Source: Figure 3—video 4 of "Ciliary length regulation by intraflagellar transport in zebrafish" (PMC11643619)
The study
The authors made a transgenic zebrafish line carrying Ift88, a component of the IFT complex, fused to GFP under a heat shock promoter, Tg(hsp70l:ift88-GFP). They use it to film IFT in living embryos and larvae, in the cilia of several organs.

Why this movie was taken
It is one of five movies, one per cilium type (ear crista, neuromast, pronephric duct, spinal cord, skin epidermis). This one shows spinal cord cilia in an otherwise wild-type, anaesthetised, agarose-embedded animal, heat shocked at 37 °C for 4 h and then returned to 28.5 °C for 2–4 h before imaging. Age is either about 1 or about 4 days; the text does not say which for this movie. Single panel, greyscale: bright signal is Ift88-GFP. Spinning-disk confocal, 100x objective, single focal plane, 200 ms exposure; the printed clock runs from 0 to 47.76 s, about 0.24 s per distinct frame. Scale bar probably 10 µm (from a legend note that seems to belong to the movies).

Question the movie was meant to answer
Can Ift88-GFP be followed inside spinal cord cilia in a living animal, and how does it behave over time?

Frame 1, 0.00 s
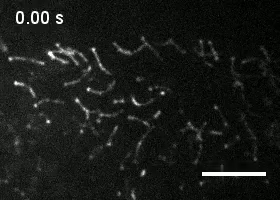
Cells of the spinal cord, probably mostly those lining the fluid-filled central canal, each extend a cilium, a microtubule axoneme sheathed in membrane. A cilium makes no protein of its own, so its parts must be imported and carried along the axoneme. From other work, IFT complexes queue at the base and assemble into trains; kinesin-2 carries them to the tip, they are remodelled there, and dynein-2 brings them back. Ift88 belongs to the IFT-B complex, so Ift88-GFP should report trains in both directions. The heat-shock pulse supplied the tagged protein hours ago, and the movie now asks whether it travels, how fast and how steadily.

The tagged Ift88 has already entered many cilia: it lines slender, curved processes, several about 5 µm long if the bar is 10 µm, while the surrounding cells stay dim. Many cilia carry a concentrated spot at one end, probably the basal pool, although a tip accumulation would look similar. Along the shafts the signal is uneven, as expected if Ift88 rides in discrete trains, but one frame cannot show motion or direction. Most shafts are sharp within a 200 ms exposure, so those cilia are not sweeping widely at this moment. Isolated dots are probably cilia crossing the focal plane or bases alone.

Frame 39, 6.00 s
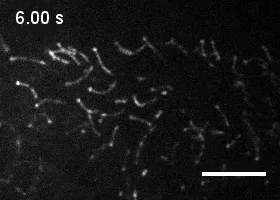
Ift88-GFP travels along cilia that keep their shape, as trains on a stationary axoneme should. In the nearly horizontal cilium left of the crowded group, a bright packet slides about 1.2 µm toward the inner end in the first 5 s, roughly 0.24 µm/s if the bar is 10 µm. In the curved, oblique cilium just below the group, the shaft has a gap at about 2 s that shifts and fills over the next seconds; from 3 s a packet moves toward the group's end at about 0.2 µm/s, so cargo is arriving in that stretch. These speeds lie near those of mouse olfactory cilia, about 0.2 µm/s [PMC4284812], and below the 0.3-0.7 µm/s reported for other mammalian cilia [PMC4171540].

The straight cilium beside the group gathers cargo at its lower end: that spot brightens by more than half while its upper spot does not, so delivery there probably exceeds departure, although a slight tilt into focus is possible.

Faint arches joining some of the dots lower in the field are present from the start, so those dots are probably ends of dim or out-of-focus cilia. The field slides sideways as one, but the cilia do not brighten or dim together.

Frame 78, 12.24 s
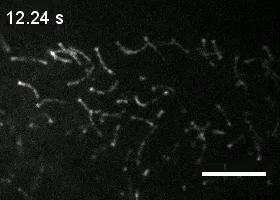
Ift88 cargo keeps moving along standing cilia, and one cilium is stockpiling it. The straight cilium's lower end spot reaches nearly twice its starting brightness by 10-12 s, while most other end spots slowly dim, so more trains probably reach that end than leave it; a tilt of the end into focus is the alternative.

In the oblique cilium below the crowded group, the packet continues toward the group's end until about 11 s at roughly 0.2 µm/s, and a gap shows behind it at 10-11 s. That gap is better read as the space behind a train than as a fixed fault in the shaft. Its outer end looks doubled because a separate dim spot lies beside it, not because the tip flexes.

In the cilium with the bright terminal spot below the horizontal one, the shaft breaks near 7 s and is continuous again by about 8 s while its end spot persists, too briefly to follow one train. In the arched cilium beneath that one, a packet moves away from the strong end spot from about 7.5 s at roughly 0.2 µm/s. Different cilia change at different times, which fits separate trains better than a shared shift of focus.

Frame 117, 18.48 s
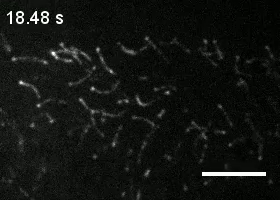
Ift88-GFP now moves in both directions, as expected if kinesin-2 carries trains out and dynein-2 brings them back. In the nearly horizontal cilium left of the crowded group, a packet travels from near the outer-left end spot to mid-shaft between 13 and 16.5 s, about 0.37 µm/s if the bar is 10 µm. In the curved cilium below the straight one, another moves toward the strong end spot between about 12 and 15 s, at roughly 0.3 µm/s.

The straight cilium shows what the spaces look like: its shaft is continuous until about 14.4 s, breaks in its outer half at 15.4 s, and is largely rejoined by 17.5 s while both end spots persist. A cilium that keeps its shape but briefly loses signal over less than 1 µm is more easily explained by moving cargo than by bending. Its lower end spot stays near its brightest until about 17 s, so that store holds while shaft traffic continues.

This cilium and the horizontal one carry a spot at each end, probably the basal pool and the tip, where trains are remodelled before returning. The spots alone do not say which is which.

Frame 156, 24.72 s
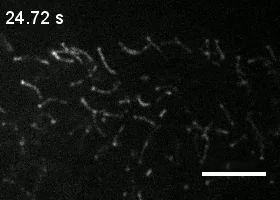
A gap opens in the nearly horizontal cilium left of the crowded group because two packets of Ift88 separate. Between about 22 and 24.5 s one runs back toward the outer-left end spot at roughly 0.3 µm/s (if the bar is 10 µm), while another, moving since about 19 s, advances toward the inner end at about 0.2 µm/s. They leave 2-3 µm of shaft nearly empty by 24.7 s. Trains moving opposite ways in one cilium fit this better than the middle dipping out of focus.

In the oblique cilium below the group, a packet moves from mid-shaft toward the group's end from about 20 s at roughly 0.27 µm/s. The shaft is continuous at 22.6 s and clearly split behind the packet by 24.7 s. The two cilia empty at different times, so each probably runs its own traffic.

The straight cilium changes at both ends. Its lower spot loses over a third of its signal between 18 and 24 s, faster than the field bleaches, so cargo is probably leaving that store, though a tilt could contribute. From about 23 s the upper spot lengthens down the shaft as a bright packet sets out.

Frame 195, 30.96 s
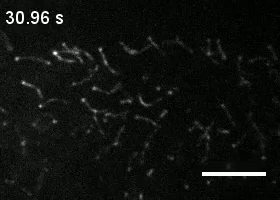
The clearest train so far leaves the straight cilium's upper end spot: a bright packet moves down the shaft until about 30 s at roughly 0.3 µm/s if the bar is 10 µm. The spot behind it is dim at 26 s and stronger again by 30.96 s, as if the pool gives up cargo and refills.

In the nearly horizontal cilium left of the crowded group, the returning packet merges with the outer-left end spot, which is compact by 26.9 s. From about 26 s another moves away from it at about 0.3 µm/s, refilling the gap. In the arched cilium lower on the left, a packet runs back toward the strong end spot between 25.5 and 30 s, also near 0.3 µm/s.

Most packets move away from the stronger end spot. In ear crista cilia of the same fish line, where the cell end is visible, base-to-tip traffic also stands out most, so these stronger spots are probably bases; no basal marker confirms it.

The oblique cilium refills along its whole shaft within about a second near 27 s, faster than these trains move, so it may have tilted slightly. Other cilia do not brighten with it, which argues against a shared focus change.

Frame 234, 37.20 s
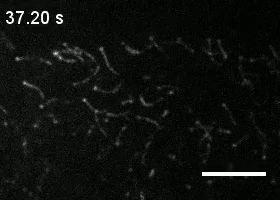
The straight cilium sends out a second train. A bright packet leaves its upper end spot at about 33 s, some 10 s after the previous one, and has moved about 0.6 µm down the shaft by 37 s, roughly 0.15 µm/s if the bar is 10 µm. Repeated departures from one spot fit a pool that loads trains in bursts.

In the nearly horizontal cilium left of the crowded group, the brighter patch on the inner part of the shaft at 34 s divides: one part heads back toward the outer-left end spot at about 0.36 µm/s, and another probably continues to the inner end. The middle is patchy by 37.2 s. In the curved cilium below the straight one, a packet creeps away from the strong end spot until about 35 s at roughly 0.18 µm/s.

The crowded group's brightest terminal spot fades by about a fifth between 31 and 37 s, much as end spots elsewhere do, so bleaching explains it and no emptying of that pool need be assumed.

The oblique cilium lines up with the group's outer arc, but a dark space of about 1 µm still separates them, so they are probably two cilia.

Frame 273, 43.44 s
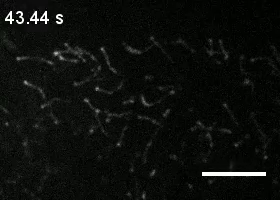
A packet of Ift88 in the curved cilium below the straight one runs back toward the strong end spot between 38 and 42 s at about 0.38 µm/s (if the bar is 10 µm), roughly twice the speed of the packet that crept outward there earlier. If that spot is the base, the return leg is the faster one. In the ear crista cilia of the same line, tip-to-base trains are also the faster ones.

In the nearly horizontal cilium left of the crowded group, the returning packet nears the outer-left end spot at 39-40 s, seen as a bright stretch beside it, and the shaft is traceable end to end by 42.5 s. In the straight cilium the latest packet travels on down the shaft until about 43 s, though its track is now close to the noise.

The dark space between the crowded group's outer arc and the oblique cilium stays in the same place. Even at these slow speeds a space between trains would have moved more than 1 µm in 4 s, so it separates two cilia. The group's brightest terminal spot goes on dimming slowly, as bleaching predicts.

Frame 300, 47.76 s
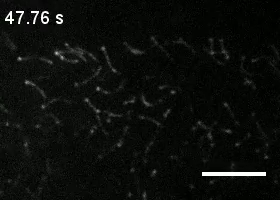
Ift88 traffic continues to the end in both directions. In the curved cilium below the straight one, a second packet runs back from the far part of the shaft to beside the strong end spot between 42 and 46.5 s, again at about 0.38 µm/s if the bar is 10 µm. Two returns at the same speed along the same bent shaft are hard to explain by focus or bending.

In the nearly horizontal cilium left of the crowded group, signal spans the shaft at 45.6 s and thins beside the outer-left end spot by 46.3 s, but it is now too weak there to follow a single packet. The oblique cilium below the group is traceable as one arc of about 5 µm, ending short of the group's outer arc.

Most end spots have fallen to roughly half their starting brightness, and the dim background falls with them, so bleaching explains the weaker links between cilia. The cilia have drifted about 1.4 µm together without changing their arrangement. Ift88-GFP can therefore be followed in living spinal cord cilia, with slow trains moving both ways between end spots that mostly persist.

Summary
Spinal cord cells build cilia on microtubule axonemes and, from other work, supply them by IFT: kinesin-2 carries trains to the tip, and dynein-2 returns them. Ift88-GFP, an IFT-B component, reports both. From 0 s it lines many slender cilia about 5 µm long (if the bar is 10 µm), often with a concentrated spot at one or both ends. Over 48 s the cilia keep their shapes while packets of Ift88-GFP travel along them. In the straight cilium, the lower end spot nearly doubles by 10-12 s and then declines, and bright packets leave the upper spot at about 23 and 33 s. In the nearly horizontal cilium, a wide gap opens by 24.7 s as two packets separate, and a new packet refills it from 26 s. In the curved cilium below the straight one, packets run back to the strong end spot at 38-42 and 42-46.5 s. Some 38 cilia and dots show no shared brightening or dimming beyond bleaching, which roughly halves the end spots, so focus change explains little of this, although single cilia may tilt.

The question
Yes. Ift88-GFP enters spinal cord cilia in a living animal and can be followed there for 48 s, and kymographs along single shafts show it moving both ways. Packets leaving the stronger end spot travel at about 0.14-0.37 µm/s, mostly near 0.2, and those returning to it at about 0.29-0.38 µm/s, if the bar is 10 µm. This is slow but close to mouse olfactory cilia, about 0.2 µm/s [PMC4284812], and below or at the low end of the 0.3-0.7 µm/s reported for other mammalian cilia [PMC4171540]. The stronger spot is probably the base, because most visible traffic leaves it, as base-to-tip traffic dominates in ear crista cilia of the same line. That assignment is an inference, and few packets can be followed over a whole shaft, so train frequency is not established.

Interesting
First, most traceable cilia do not beat. In other work, central canal cilia of similar length, about 5.8 µm, beat at tens of hertz in 30 h embryos [PMC6989091], which would blur at 200 ms. These may therefore be primary cilia, immotile at this stage, or a selected subset. I am fairly sure of the stillness, not its cause. High-speed imaging with a membrane marker, at both ages, would test it.

Second, the well-resolved cilia on the left side of the field carry their stronger end spot on the same side, and most of their traffic runs away from it. If these spots are bases, the cells share a polarity, as the caudally tilted motile cilia of the central canal do [PMC10617989]. Confidence is moderate, because the sample is small. A basal body marker and known body axes would test it.

Third, IFT here looks slower than in the much longer ear crista cilia of the same line, where packets move at about 0.5 µm/s from base to tip, and faster on return. Cilium length or cell type could set the speed; two movies cannot separate them. Comparing cilia of different lengths within one cell type would. The curved cilium below the straight one also passes packets along its bend, so the bend does not block transport.

